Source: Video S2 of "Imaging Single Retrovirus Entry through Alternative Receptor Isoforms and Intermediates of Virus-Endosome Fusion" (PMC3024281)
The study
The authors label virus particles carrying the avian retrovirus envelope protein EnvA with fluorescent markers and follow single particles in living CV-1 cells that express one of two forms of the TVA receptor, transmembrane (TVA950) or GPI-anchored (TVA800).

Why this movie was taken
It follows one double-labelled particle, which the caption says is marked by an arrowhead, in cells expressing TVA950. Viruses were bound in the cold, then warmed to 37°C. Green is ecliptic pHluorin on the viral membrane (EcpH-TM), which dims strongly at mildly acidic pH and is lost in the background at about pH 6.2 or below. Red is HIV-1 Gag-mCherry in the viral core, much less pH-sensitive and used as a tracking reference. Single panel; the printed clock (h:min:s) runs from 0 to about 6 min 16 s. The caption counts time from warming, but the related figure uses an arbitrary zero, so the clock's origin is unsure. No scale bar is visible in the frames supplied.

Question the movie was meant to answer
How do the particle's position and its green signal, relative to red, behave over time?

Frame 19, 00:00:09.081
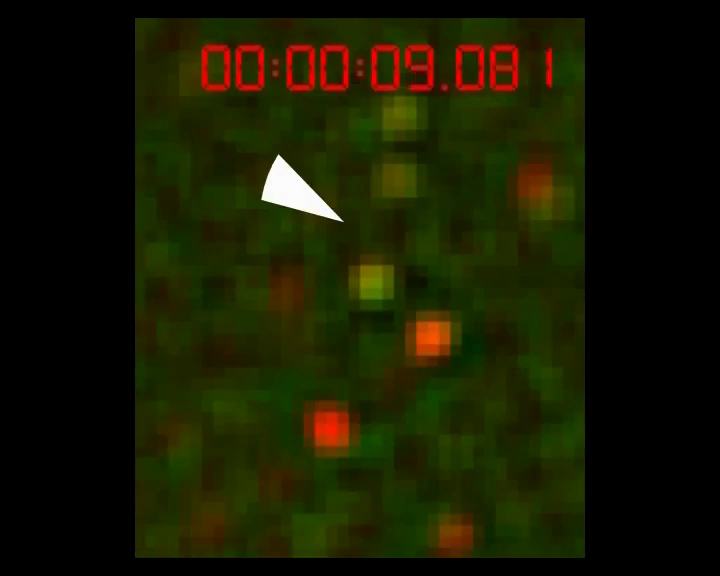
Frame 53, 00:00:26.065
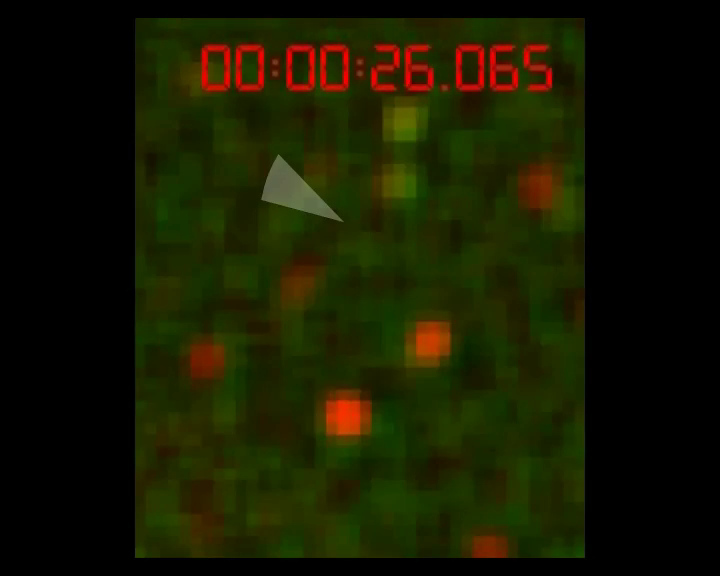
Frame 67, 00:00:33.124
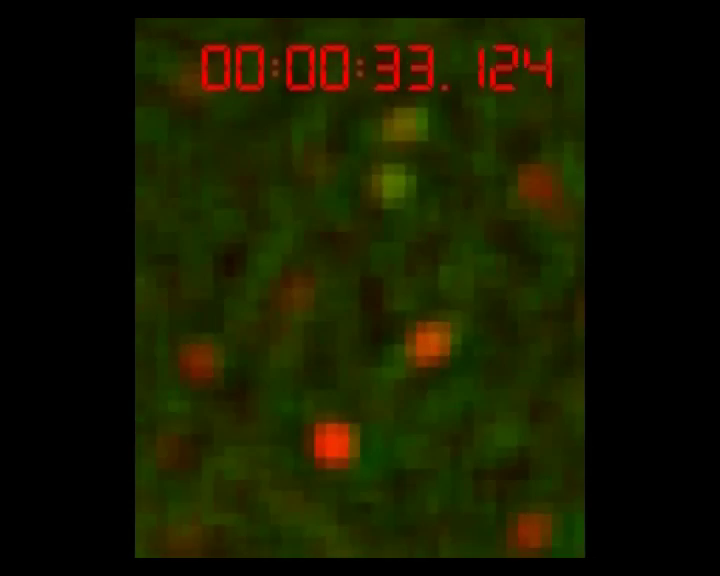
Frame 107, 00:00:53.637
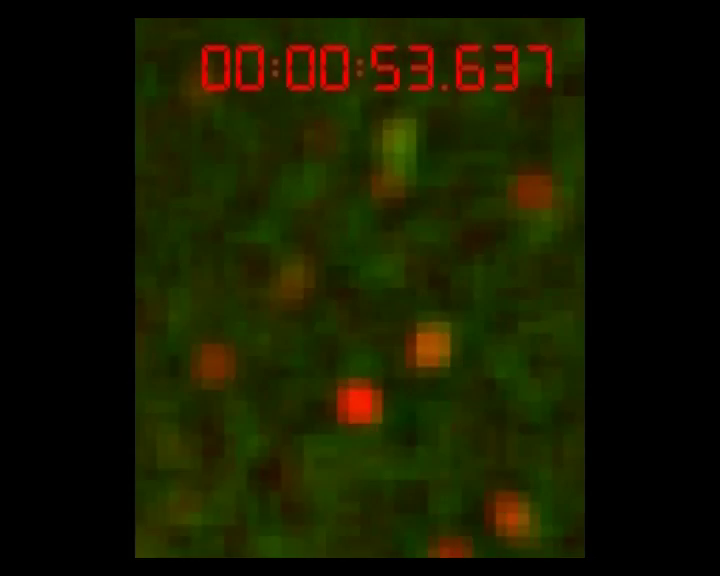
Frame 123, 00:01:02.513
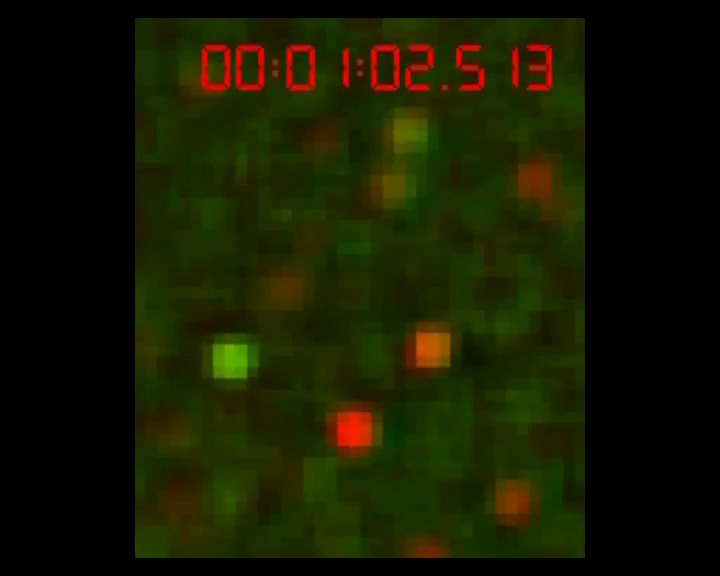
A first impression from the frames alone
A virus goes dark in acid for about 42 s, then regains its full EcpH signal almost in place. Frames: EcpH is at background from about 17 s to 59 s while the Gag-mCherry spot remains continuously visible. EcpH then returns between 60 and 66 s to about its starting strength, with little displacement. Established knowledge: EcpH dims reversibly in acid, and the endocytic route normally becomes more acidic with time. Inference: an endosome may have recycled the virus to the surface after acid exposure, or lost its acidity. If that exposure began activating EnvA, the virus would be returned outside after a potentially inactivating or priming step. The exclusion of fusion rests on the sensor facing outward; a sensor reading the virus interior could also recover when a pore opened to the cytosol. Full recovery shows that little EcpH was destroyed or lost during the acid period. The background does not mention this recovery, and the arrowhead disappears before it.

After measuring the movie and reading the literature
A virus goes dark in acid, then relights
In this movie one virus loses its acid-sensitive green glow for about 42 seconds and then regains about its starting glow on the same core before fading again over minutes, an event the paper itself names, pictures and plots.

The observation is real, in 1 of 1 marked particle, and it is what the authors made the movie to show.

What was not tested comes first. Nothing in the movie says whether the virus returned to the cell surface, since no external acid, quencher or surface imaging was applied. Nothing reports the state of EnvA. The green display also reaches its ceiling at the start and after recovery, so the size of the recovery is approximate in the video.

Ecliptic pHluorin on the viral membrane dims in acid, while Gag-mCherry marks the core. The marked virus starts bright in green (153) and red (80). Green first falls to 70 at 9-12 s, before the virus jumps to the lower left. It then stays at 3.1 until 59.2 s, no different from empty background (-0.4 +/- 6.6), with red at 73. From 59.2 to 62.5 s it rises from 2.5 to 128, and over 64-75 s it averages 144, 94% of the start, or 91% as a ratio to red. As green returns its centre stays within 4 pixels of red until 63.7 s, and within 6 until 66.9 s. Red is 14% higher for a few seconds, which is far too little to explain the change. Neighbours and background are steady, and a separate yellow-green virus loses only about a sixth of its green over the movie, so neither artefact nor bleaching accounts for the sequence.

The best reading is that one virus visited a mildly acidic compartment and came back to near-neutral surroundings (about 95%). Surface return is the likelier destination (about 55%), but a near-neutral internal vesicle remains open, and the authors say so. The slow later fade does not give a clear moment of re-uptake.

The caption is titled "Virus recycling and re-internalization", and Figure 3F-G plots and pictures the event. One disagreement deserves mention: the figure shows green dropping sharply near 112 s, whereas the video shows only a small change there. I cannot explain it, and it does not affect the dark and recovery phases.

A later HIV-1 study describes the same behaviour as "blinking" in about 0.8% of particles, with no content release while blinking. In Video S1 I found 0 clear cases among 74 tracks, which the stated frequency below 1% makes unsurprising.

Verdict: real, correctly described, already in the source paper. Only the suggestion about EnvA goes further, and it has no evidence here.

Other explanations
1. Near-neutral internal compartment, or an endosome losing its acidity: about 38%. For: the authors' own alternative. Against: fast, nearly complete recovery.
2. A second green-bright virus replacing or joining the dark one: about 3%. For: frames were sampled every second one; red is briefly 14% higher afterwards. Against: green rises stepwise over four decoded frames on the red core, with no incoming green spot, and red returns to 68.6 at 75-90 s.
3. Focus, gain or channel artefact: under 1%. Against: red and three neighbours' green are steady, field mean flat.
4. A fusion pore letting the sensor read cytosolic pH: about 3%. For: Gag-mCherry need not be released. Against: EcpH is drawn outside the membrane, and anti-FLAG, whose tag is on the EcpH side of the construct, removes almost all infectivity; green also falls again.
5. EnvA primed or inactivated by the excursion: no readout, cannot be judged.

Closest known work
PMC3024281 (source, opened): this very event, named, pictured and plotted. Left as new: nothing in the observation.
PMC4749635 (opened by keyword): nearest independent result. HIV-1 particles with EcpH-ICAM "blink" between dark and bright in CV-1/CD4/CXCR4 cells, about 0.8% of particles; fast recovery read as one-step return to the surface; abolished by BafA1 (data not shown there); none seen without CD4; no content release while blinking. Same sensor type and parent cell line; different envelope and receptor.
PMC4065388 (opened by keyword): same EnvA system with Rab5; passages found describe loss, not recovery, of EcpH.
PMC10510587 (opened by keyword): no match for recycling or recovery terms.
Left over: only the untested idea that the excursion primes or inactivates EnvA.

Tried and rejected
First automatic track locked on to the arrowhead and was discarded; redone with it masked and a second seed after the fast move. The "faint" neighbour track later jumped to the target and its late values are not used. Particle swap, gain or focus change, and bleaching were tested and rejected; no exactly duplicated neighbouring frames were found. Three candidate repeats in Video S1 were rejected on inspection. Display clipping was found and limits the "full recovery" figure.

